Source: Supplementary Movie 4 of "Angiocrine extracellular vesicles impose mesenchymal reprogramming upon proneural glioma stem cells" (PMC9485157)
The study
The authors culture patient-derived human glioblastoma stem cells, of proneural or mesenchymal subtype, with endothelial cells, endothelial conditioned medium or extracellular vesicles purified from that medium, and test what these do to the cells' growth pattern, markers and movement.

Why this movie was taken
It is the endothelial-vesicle condition; a companion movie shows the same line given its own vesicles. Sparse cultures of the proneural line GSC157, a type usually grown in suspension in serum-free medium, were given endothelial vesicles and followed in an Incucyte live imager for up to 4 days. It is a single grey transmitted-light view with no fluorescent marker, so only cell outlines and positions are seen. The methods give a 10x objective and one image every 30 min for Incucyte recordings of conditioned-medium cultures; whether this applies here is not stated. Many frames in the file are repeats. No clock or scale bar is visible, and the endothelial source of the vesicles is not given for this movie.

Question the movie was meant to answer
How do the shape, movement and grouping of these cells behave over time in the presence of endothelial vesicles?

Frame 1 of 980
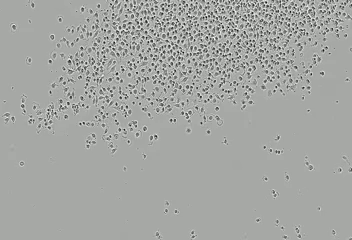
GSC157 cells are patient-derived glioblastoma stem cells of the proneural subtype. In serum-free medium such cells usually hold onto each other more than onto plastic and grow as floating spheres. To leave that state, a cell has to engage integrins with a substrate, spread by actin-driven protrusion, and generate traction. Endothelial cells of the tumour vessels can influence this balance through secreted factors and through extracellular vesicles, membrane parcels carrying proteins, lipids and RNAs that recipient cells bind or take up. The experiment supplies those vesicles and asks whether the cells stay rounded and gather into spheres, or attach, elongate and migrate. The vesicles are too small to see here, so only the cells' behaviour can report on them.

At the start the cells are mostly single and compact, with no mature sphere. Many lie in one crowded patch, probably because they settled unevenly after seeding, while singles, pairs and short chains occupy the open surface around it. Most are round, which fits cells that are freshly dissociated or weakly attached, but some within the patch and along its edge are already spindle-shaped or flattened, so adhesion has probably begun in a minority. Movement cannot be judged from one frame, and some small dark bodies may be dying cells.

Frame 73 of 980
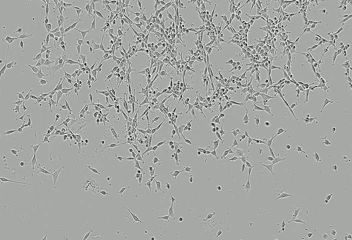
The GSC157 cells have attached, spread and become motile, and they are now pulling together into a network. Spreading came first: round cells flattened into spindles and multipolar shapes early in the interval, which implies integrin adhesion and actin-driven protrusion. The cells then moved out of the crowded patch onto the open surface, so its edge dissolved. Crowding may have helped drive this spread, but isolated cells also elongated, so polarisation does not require packed neighbours.

Later, cells inside the former patch lined up end to end into branching cords, and cell-free gaps opened and widened between them. Probably they keep contacts with neighbours while pulling on the substrate and each other, so tension gathers them into strands. Knots of rounder cells persist within the cords, showing that cell-cell cohesion remains, but no sphere has formed. In the companion culture, given the line's own vesicles, some cells also elongate and gather into short clumps by this frame, but most single cells stay round. Some attachment therefore needs no endothelial vesicles, and what differs here is how many cells spread and disperse. That culture began sparser, so density may contribute.

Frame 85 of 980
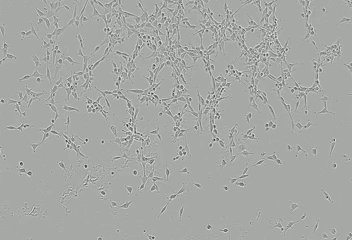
The GSC157 cells keep remodelling their network without leaving the adherent, elongated state. Near its centre, a bundle of spindle cells that had ended short of a knot of rounder cells makes contact with it, then becomes one narrow, nearly straight cord. A separate chain beyond the knot is also drawn into this line, and the open space beside it enlarges. The sequence, contact first and straightening later, suggests that cells adhere to each other and then pull along the strand with actomyosin tension, though crawling along neighbours would also align them.

The junctions are not permanent: cords shift and rejoin, and small groups of rounder cells persist or gather at the network's margin, still linked to or surrounded by spindles. Cohesion and migration therefore coexist, with no compact sphere yet. Singles outside the network remain polarised and change position. The cells' paler look is probably a focus change, so it does not show further flattening.

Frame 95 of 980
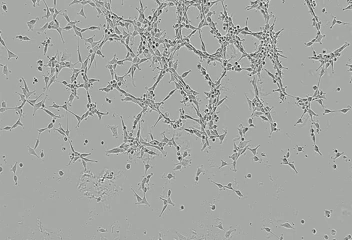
The network rewires by breaking one link and making others, while the cells stay adherent and elongated. The central cord that had just straightened detaches from the arc of cells above it. It first thins and kinks near that junction, then separates, leaving a short chain with a free end and merging the open spaces on either side. Meanwhile, cells below the break connect sideways to a small neighbouring cluster, and this bridge narrows into a taut-looking strand. The arc also becomes slimmer and smoother after the break. Probably actomyosin pulling exceeded the strength of a few cell-cell contacts, and the load shifted to remaining strands, though cells simply crawling away could also open the link.

A diagonal bundle of spindles extends to join the lower cord, closing another mesh. Rounder cells remain strung along the cords and junctions without compacting into a sphere, so cohesion here still builds chains. Their darker look is mostly focus, so it is not evidence of rounding up.

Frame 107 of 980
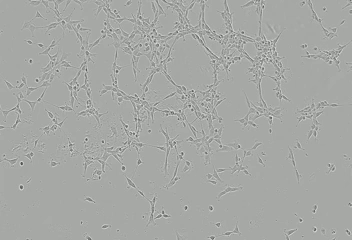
The network coarsens: small meshes close while one large, rounded opening remains, so the cells are still exchanging contacts instead of settling. The detached central chain rejoins the arc first, and the sideways bridge to the small cluster is lost, so that bridge was not a lasting replacement. The rejoined cord then slims to little more than a single file of cells. Just above it, a narrow mesh closes as its two bordering strands merge into one straight cord. Later, the two cords flanking the lower gap fuse across it, giving the opening a curved lower rim.

This resembles zippering, probably driven by cell-cell adhesion and shared actomyosin tension, although migration along neighbours could do the same. Toward the network's flank, one strand draws out thin and straight, while late in the interval the link between two outlying groups breaks. Cells beyond the network still elongate and form short chains. The knots hold rounder cells but remain spread and tethered, with no sphere.

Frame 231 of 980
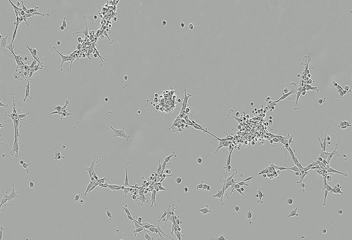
The GSC157 network is collapsing into separate cell masses, as cohesion and contraction now outpace spreading. An outlying group at the network's flank is the first to round into a compact ball, which re-spreads into spindles by the end, so rounding can already be undone. The large opening loses part of its border when a cord breaks from the lower network. That cord, left with a free end, shortens and thickens, then loses most of its tethers and rounds into a compact, isolated cluster, the first sphere-like body within the network itself. Opposite it, another cord thins to a long strand and separates from the cells above, and its tail later disappears as the knot below enlarges. A neighbouring cluster also merges into this knot.

Probably actomyosin tension breaks the weakest links, and freed strands retract around cell-cell adhesions, though migration inward could contribute. The large knot remains anchored by spindles and stretched cords, and scattered cells stay elongated, so adhesion is not lost everywhere. The earlier reading of a sustained adherent, migratory state therefore needs tempering: cells can regroup with vesicles supplied. Some thinning of the population may reflect cells leaving view.

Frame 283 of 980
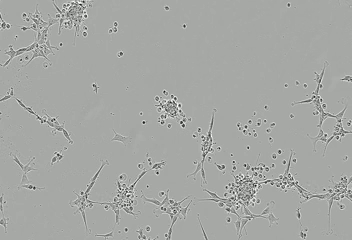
The cell masses prove mobile and partly reversible, so compaction here is not a one-way step to spheres. The cord between the small spindle cluster and the large knot breaks early, and the freed cluster rounds into a compact ball. It later sends processes out from opposite ends and becomes spindle-shaped again, so its cells can still rebuild adhesion and protrusion after rounding up.

The large knot shifts as a body toward the cords on its lower side, fastest midway through the interval, and leaves a patch of round single cells where it had been. Spindle cells at its base probably pull it by traction and cord tension, while weakly bound cells drop off. Those left behind stay round and nearly still, so they may be poorly attached, stressed or dying.

The first sphere-like body also loosens, with single round cells gathering around a smaller core. Cohesion and spreading thus still alternate, even while the masses draw apart.

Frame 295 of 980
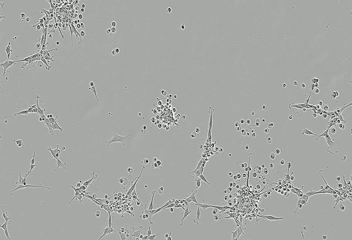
The large knot gains a new mechanical partner as another link weakens, so the GSC157 cells still trade contacts. Spindles from its base and the neighbouring spindle cluster reach toward each other, meet, and by the end form one drawn-out cord. A second spindle nearly touches the freed central cluster, but no stable link follows. A bridge from this cord to the next knot forms midway and is then lost, and the cord on the knot's far side thins or breaks late.

Elsewhere, a long chain loses its outer contact and shortens into a branched group, and a branch at the network's flank stretches to a thread before retracting, its tip cells rounding. Probably traction and actomyosin tension are testing which adhesions hold. The uppermost mass absorbs the spindles beside it early, while a compact group re-spreads, so gathering and spreading continue together. The round cells left behind barely move, supporting poor attachment or reduced viability.

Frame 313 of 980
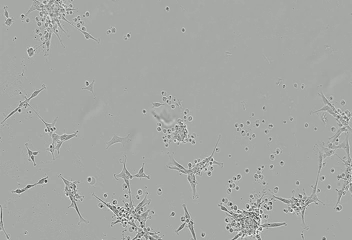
The GSC157 cells again lose cell-cell links faster than the links stabilise, and freed groups respond by re-spreading and reaching elsewhere. The cord the large knot had just gained breaks early: its cells first stay tethered to the knot as a short branch, then separate as a spindle cluster, so that partnership was only transient. On the knot's other side, the neighbouring cluster detaches and briefly compacts, then re-spreads. Late and quickly, flattened cells connect it to the flank group as a long strand, while its old lateral cord is lost. Probably traction breaks weak contacts and protrusion then finds new ones.

The lower knot likewise releases a side branch but extends toward newly spread cells, and a spindle chain draws out from the uppermost mass. The first sphere-like body shifts as a small core, shedding round cells behind it, which suggests that even compact groups can move. The older patch of round cells stays put. One broad, flat cell also barely moves, so spreading alone does not ensure migration.

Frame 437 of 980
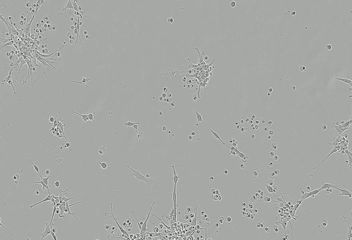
The GSC157 masses now migrate, join, split and re-spread, so clusters act as mobile units that keep their adhesive machinery. The freed spindle cluster spreads first, then extends a long process that links to the large knot before mid-interval. It then pulls in two. The half tied to the knot, with its round cells, is drawn into an arched cord that briefly bridges the large and lower knots. The other half stays beside the old round-cell patch as a spindle chain, which contracts into a clump and re-extends along a new axis. Traction pulling the two halves apart probably made this split.

The large knot meanwhile shifts steadily toward the lower knot and leaves another scatter of round cells behind, which suggests that well-anchored spindles pull the mass while weakly bound cells drop off. Late on, a thin column of cells reaches out from it onto open surface.

The first sphere-like body leaves its shed cells, compacts, then grows short processes and loosens into a branched group, so sphere-like packing remains reversible. The uppermost mass fans out radial processes. Probably protrusion and integrin traction alternate with contractile gathering. The older round cells remain in place.

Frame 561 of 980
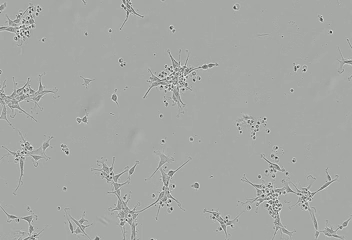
The GSC157 masses keep crawling and regrouping as spiky, adherent clusters, and they now appear to gather round cells as well as shed them. The first sphere-like body stretches toward the cells it had dropped, then broadens into a radial star as most of that trail disappears into or beside it. Similarly, much of the string below the older round-cell patch vanishes late, where spindle groups converge. My earlier picture of one-way loss was too simple: some shed cells can probably be re-bound and carried by spindle neighbours, although others may have detached. The older patch itself stays largely in place.

The uppermost mass extends multicellular processes, moves away from many round cells and narrows into a cord, then retracts long branches into a smaller cluster. The large knot gives way to branched, linked cords, though part may have left view. The cord arching from the large knot's former neighbour to the flank group is lost early. The flank group then migrates inward as a unit and by the end lies against that neighbour and the round cells gathered there. Adhesion, traction and contraction are thus still cycling, with no stable sphere.

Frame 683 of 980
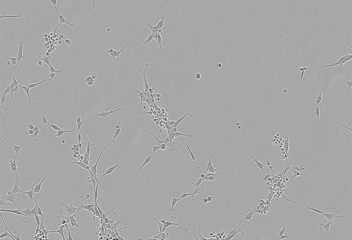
The GSC157 spindle cells now work as carriers, moving round cells around the surface while their own links keep breaking. The clearest case is the older round-cell patch, which long stayed put. A small rounded clump arrives beside it, flattens into a three-pronged spindle cell and lays one process on the patch. Over the next few images most of the patch, a dozen or so round cells, is drawn against this cell as a group. It is carried off along it as it stretches, then brought back as the stretched cell shortens, and joins the lower-right mass through spindles. Two round cells beyond the process's reach stay where they were. Adhesion to a motile neighbour, with contraction of its process, probably does the pulling. My earlier reading of that immobility as poor viability was therefore too strong: the cells remained able to bind neighbours, although their health is still unknown.

The radial star draws out into a column. Its lower end briefly joins a long cord to the cells below, which then breaks; its upper arm thins and separates as an independent spindle group. Opposed traction at the two ends could explain both the stretching and the splitting. Elsewhere, lower chains keep breaking and rejoining, and many single cells stay elongated, so clustering has not ended spreading.

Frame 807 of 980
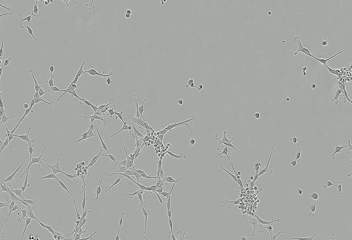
The GSC157 cells build a branched network again around cores of round cells, so compaction and spreading still alternate late in the recording. The lower-right groups first fuse into one dense, nearly isolated rosette with short radial spindles. It shifts gradually, then extends long, branching multicellular arms by the end. Probably cohesion and contraction pack the core while spindle cells at its rim keep integrin contacts and protrude from it.

The central column follows a similar course: its round cells gather into a knot while its upper end draws out as a spindle chain. The knot then stays nearly in place as spindles join it to a small neighbouring cluster, closing meshes midway. Several of these links break, and new cords form beside and below the knot. Balanced pulls from several sides could hold it still, though weaker traction would look the same. Meanwhile, the upper-left round-cell cluster leaves view, with spindles at its margin, so its loss here need not mean death.

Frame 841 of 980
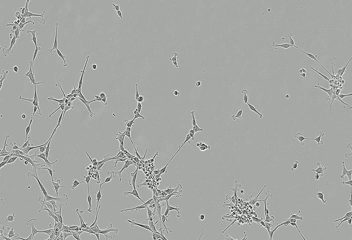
The GSC157 cells redirect their network by swapping partners around the central knot. The upper spindle group first reaches the knot's flank by a diagonal chain, which is drawn to a thread midway and lost. Cells to its side meanwhile line up into a long, nearly straight cord leading to the spindles above the knot. By the end this cord has broken too, leaving rounded cells near both freed tips while the upper group gathers into a spiky cluster. This fits recoil under actomyosin tension, though the break itself falls between frames.

The small round-cell cluster loses its lateral chain but gains an arched cord to the knot, which drifts toward the lower cells.

The rosette sheds its upper arm early, and the freed cells probably form the compact clump now lying apart. The rosette's core stays packed but spreads low, with spindles along its flank, so the long arms noted earlier were transient and cohesion still coexists with adhesion.

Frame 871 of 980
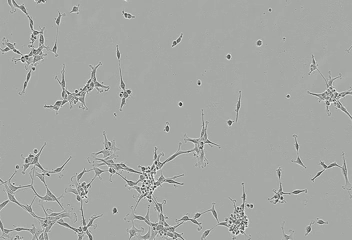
The GSC157 network around the central knot splits apart by slow thinning followed by rapid release, while the knot keeps its round-cell core. Its upper chain first draws out to single cells and threads, then parts from the spindle group above late in the interval. The freed group gathers into a smaller clump below a spindle chain, while the remnant folds back toward the knot as spread cells. The spiky cluster to its side also loses its long tether late and becomes an adherent island. Probably opposed traction overloads these few-cell links and contraction retracts the ends, though active crawling could add to both.

The knot's other arm shortens and thickens instead of breaking, and its outer group takes up the compact clump early, so that clump could still spread and bind. The rosette packs into a smaller core, its side arm separates late as a branched group, and spindles bridge toward the lower network. Compaction again leaves peripheral cells motile.

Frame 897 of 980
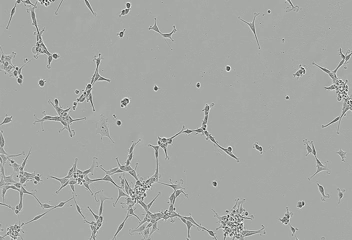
The GSC157 cells keep switching between rounding and spreading, while the knot's links are drawn out and rebuilt. The arm I described as shortening and thickening reverses: its outer group sheds cells midway, and the arm stretches into an angular, mostly single-file chain joined to the knot by one straight tether, probably under opposing traction. On the opposite side, the link to the small round-cell cluster loosens early. The cluster then extends spindles toward the knot and a cord re-forms. A flattened cell leaves this bundle and stays spread but nearly still, as another broad cell did before.

The rosette holds compact, then broadens quickly late on as short spindles radiate from its rim, probably through renewed integrin adhesion. Meanwhile, an upper spindle chain contracts into a small ball, and the group beside it splits in two. A long-round single becomes multipolar, and a rounded pair spreads into spindles, so at least some round cells remain able to adhere and polarise; others stay round.

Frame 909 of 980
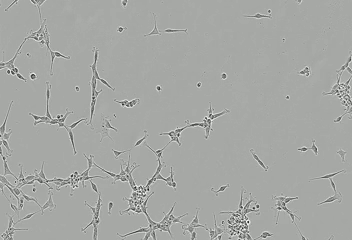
The GSC157 cells tip back toward spreading, and several rounded units reopen while the central knot keeps its core. The small ball formed by the contracted chain lengthens and sends processes from both ends. The spindle group beside it gathers round cells early, then stretches into a slender column. A lone round cell and a rounded pair also polarise, so renewed protrusion and adhesion probably need no close neighbours; other singles stay round.

The knot's outer group retracts its long arm and compacts early, its link to the tether becoming tenuous. It then re-spreads, and a thin process restores contact by the end. A shorter side chain thins to a thread, breaks and leaves two spindles, while one of the knot's cords to the small round-cell cluster is lost. Opposed traction could cause both losses. A polarised cell now lies against the still, flat cell after a nearby round one disappears, probably the same cell. The rosette packs its core again while spindles lengthen from its upper rim.

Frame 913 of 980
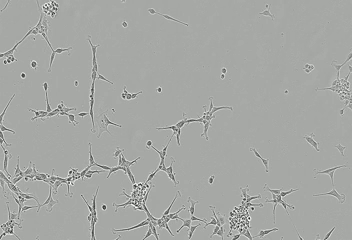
The GSC157 cells keep strengthening links around the central knot while several freer cells lose their elongated shape. The knot's upper spindles and the small round-cell cluster, separated by a narrow break, are rejoined by a continuous chain of spindles. The outer group also holds its restored thin link. The nearby triangular cell reaches the spindles above the knot, while the polarised cell beside it is probably the round one now held at a branch tip. Two other singles also round up, through weakened adhesion or perhaps preparation for division, which outlines alone cannot separate.

The slender column lengthens to nearly single file, whereas the neighbouring group retracts its long lower leg and a spindle now meets the column. The reopened ball partly rounds again, so its spreading was brief. The rosette shortens its upper spindles around a packed core. A round-cell cluster that has kept to the upper-left margin is now fully in view, partly because the field shifted, so this is not an arrival; if it is the one that left earlier, that loss was indeed not death.

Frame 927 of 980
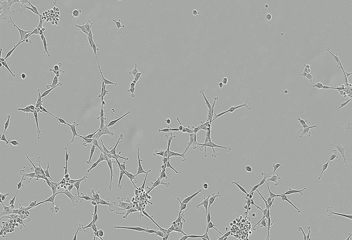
The GSC157 cells reroute the network above the central knot into a new junction, so the strengthening I described last time was brief. The slender column and an upright spindle from the knot's upper chain grow toward each other. Around mid-interval the neighbouring group and the long-still flat cell also reach the column, and soon one spread hub links all of them to the knot. The old chain to the small round-cell cluster is meanwhile reduced to a fine diagonal strand, near or past breaking by the end. A bridge from the knot's flank to the lower spindle column forms and is lost.

As the column gains this lower anchor, its top fans out broadly and moves away, thinning the stretch between them to a thread. This fits protrusion and integrin traction pulling against the new attachment. Isolated elongated cells round up while some small clusters spread, so shape changes are not synchronous. The rosette keeps a packed core as its upper arm draws out toward the spindle group beside it.

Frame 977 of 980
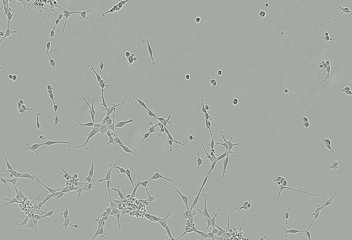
The GSC157 cells dissolve the new junction above the central knot by pulling it apart, so this hub was as temporary as earlier links. Its top fan reaches the upper-left round-cell cluster early, then the thread to the column snaps. The hub meanwhile arches between two legs, one growing to the small round-cell cluster and the other to the knot. Both legs thin and part late, leaving a detached star with radial spindles. This fits opposed traction overloading few-cell links while the rim cells keep protruding.

The knot takes in neighbouring spindles and broadens sideways, while the small cluster gains a cord to the lower-left mass. To the right, a chain breaks midway, then rebuilds by the end as a long cord to the lower network. The upper-left spindle groups fragment into short chains and a small clump. Round singles persist, and the rosette partly leaves view. Near the recording's end, the cells still alternate between cohesion and adherent migration. The same line given its own vesicles has by then gathered almost entirely into compact round masses, without cords. That contrast supports an endothelial-vesicle effect, though the companion culture began sparser and is a single recording.

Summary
GSC157 cells balance cell-cell cohesion against adhesion to the substrate. Integrin adhesion and protrusion probably spread and move them, while cell-cell contacts and actomyosin contraction gather them. The file holds 261 different images; if they span at most 4 days, images lie about 22 min apart or less, so a 30 min interval does not fit. Times are therefore given as frame numbers.

At frame 1 most cells were round, many in one crowded patch. By frame 73 they had flattened into spindles, moved outward and aligned into branching cords. Through frame 107 the cords broke, rejoined and zippered into a coarser network. By frame 231 it had collapsed into separate masses, including one compact, sphere-like body; an outlying ball had already formed and re-spread. From 283 to 561 these masses crawled, shed and regained round cells, and re-spread; the sphere-like body became a radial star. Between 647 and 683 a spindle cell carried away a long-still round-cell patch. A branched network had re-formed by 807, and its links kept stretching, breaking and being replaced to 977. Cords, knots, singles and detached spindle groups then coexisted.

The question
With endothelial vesicles, the cells mostly attach, elongate and move, singly and as chains or clusters. They also group repeatedly, but as spiky, tethered knots with round-cell cores. Compact bodies formed (frame 231; the rosette, 683-871), but several groups reopened, and the first sphere-like body spread (561). Behaviour is an ongoing alternation, neither steady dispersal nor lasting sphere growth. Glioma cultures elsewhere also switch reversibly between adherent and sphere growth, depending on the medium (PMC5325344).

The companion, given the line's own vesicles, behaves differently. Its cells elongate only briefly and in small clumps, round into clusters by about frame 195, and fuse into large smooth spheres. From frame 841 on, near-convex masses hold 50-85% of the cell-covered area there, against 1-5% here. This supports disrupted sphere formation with endothelial vesicles. It does not prove it: about 700 cells were detectable at the start here against 400 there, their layout differed, and each condition is one recording. Shedding and regaining round cells occurs in both, so that is not specific to endothelial vesicles.

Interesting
1. Spindle cells transport round cells: one laid a process on the still patch (647), drew in a dozen or so cells as a group (657), carried them off and brought them back to a larger mass (683), while two cells out of reach stayed put. Clusters may combine motile rim cells with passive cargo. I am confident of the transport, seen image by image, but not of whether the cargo is passive or healthy. Sparse nuclear labelling, a viability dye and adhesion-blocking antibodies would test it.

2. Cords thin to few-cell threads, part and shorten (231, 871, 977), suggesting that tension sets network lifetime. I am confident of the sequence, less so of the force, because crawling could contribute. Traction-force imaging, laser cutting and myosin inhibition would separate these.

3. Isolated cells and small groups round and spread at different times (897-927), so each may switch adhesive state independently, perhaps through uneven or fading vesicle uptake, or division. The switching is visible; its cause is a guess. Labelled vesicles, re-dosing and a cell-cycle reporter in tracked cells would test it.

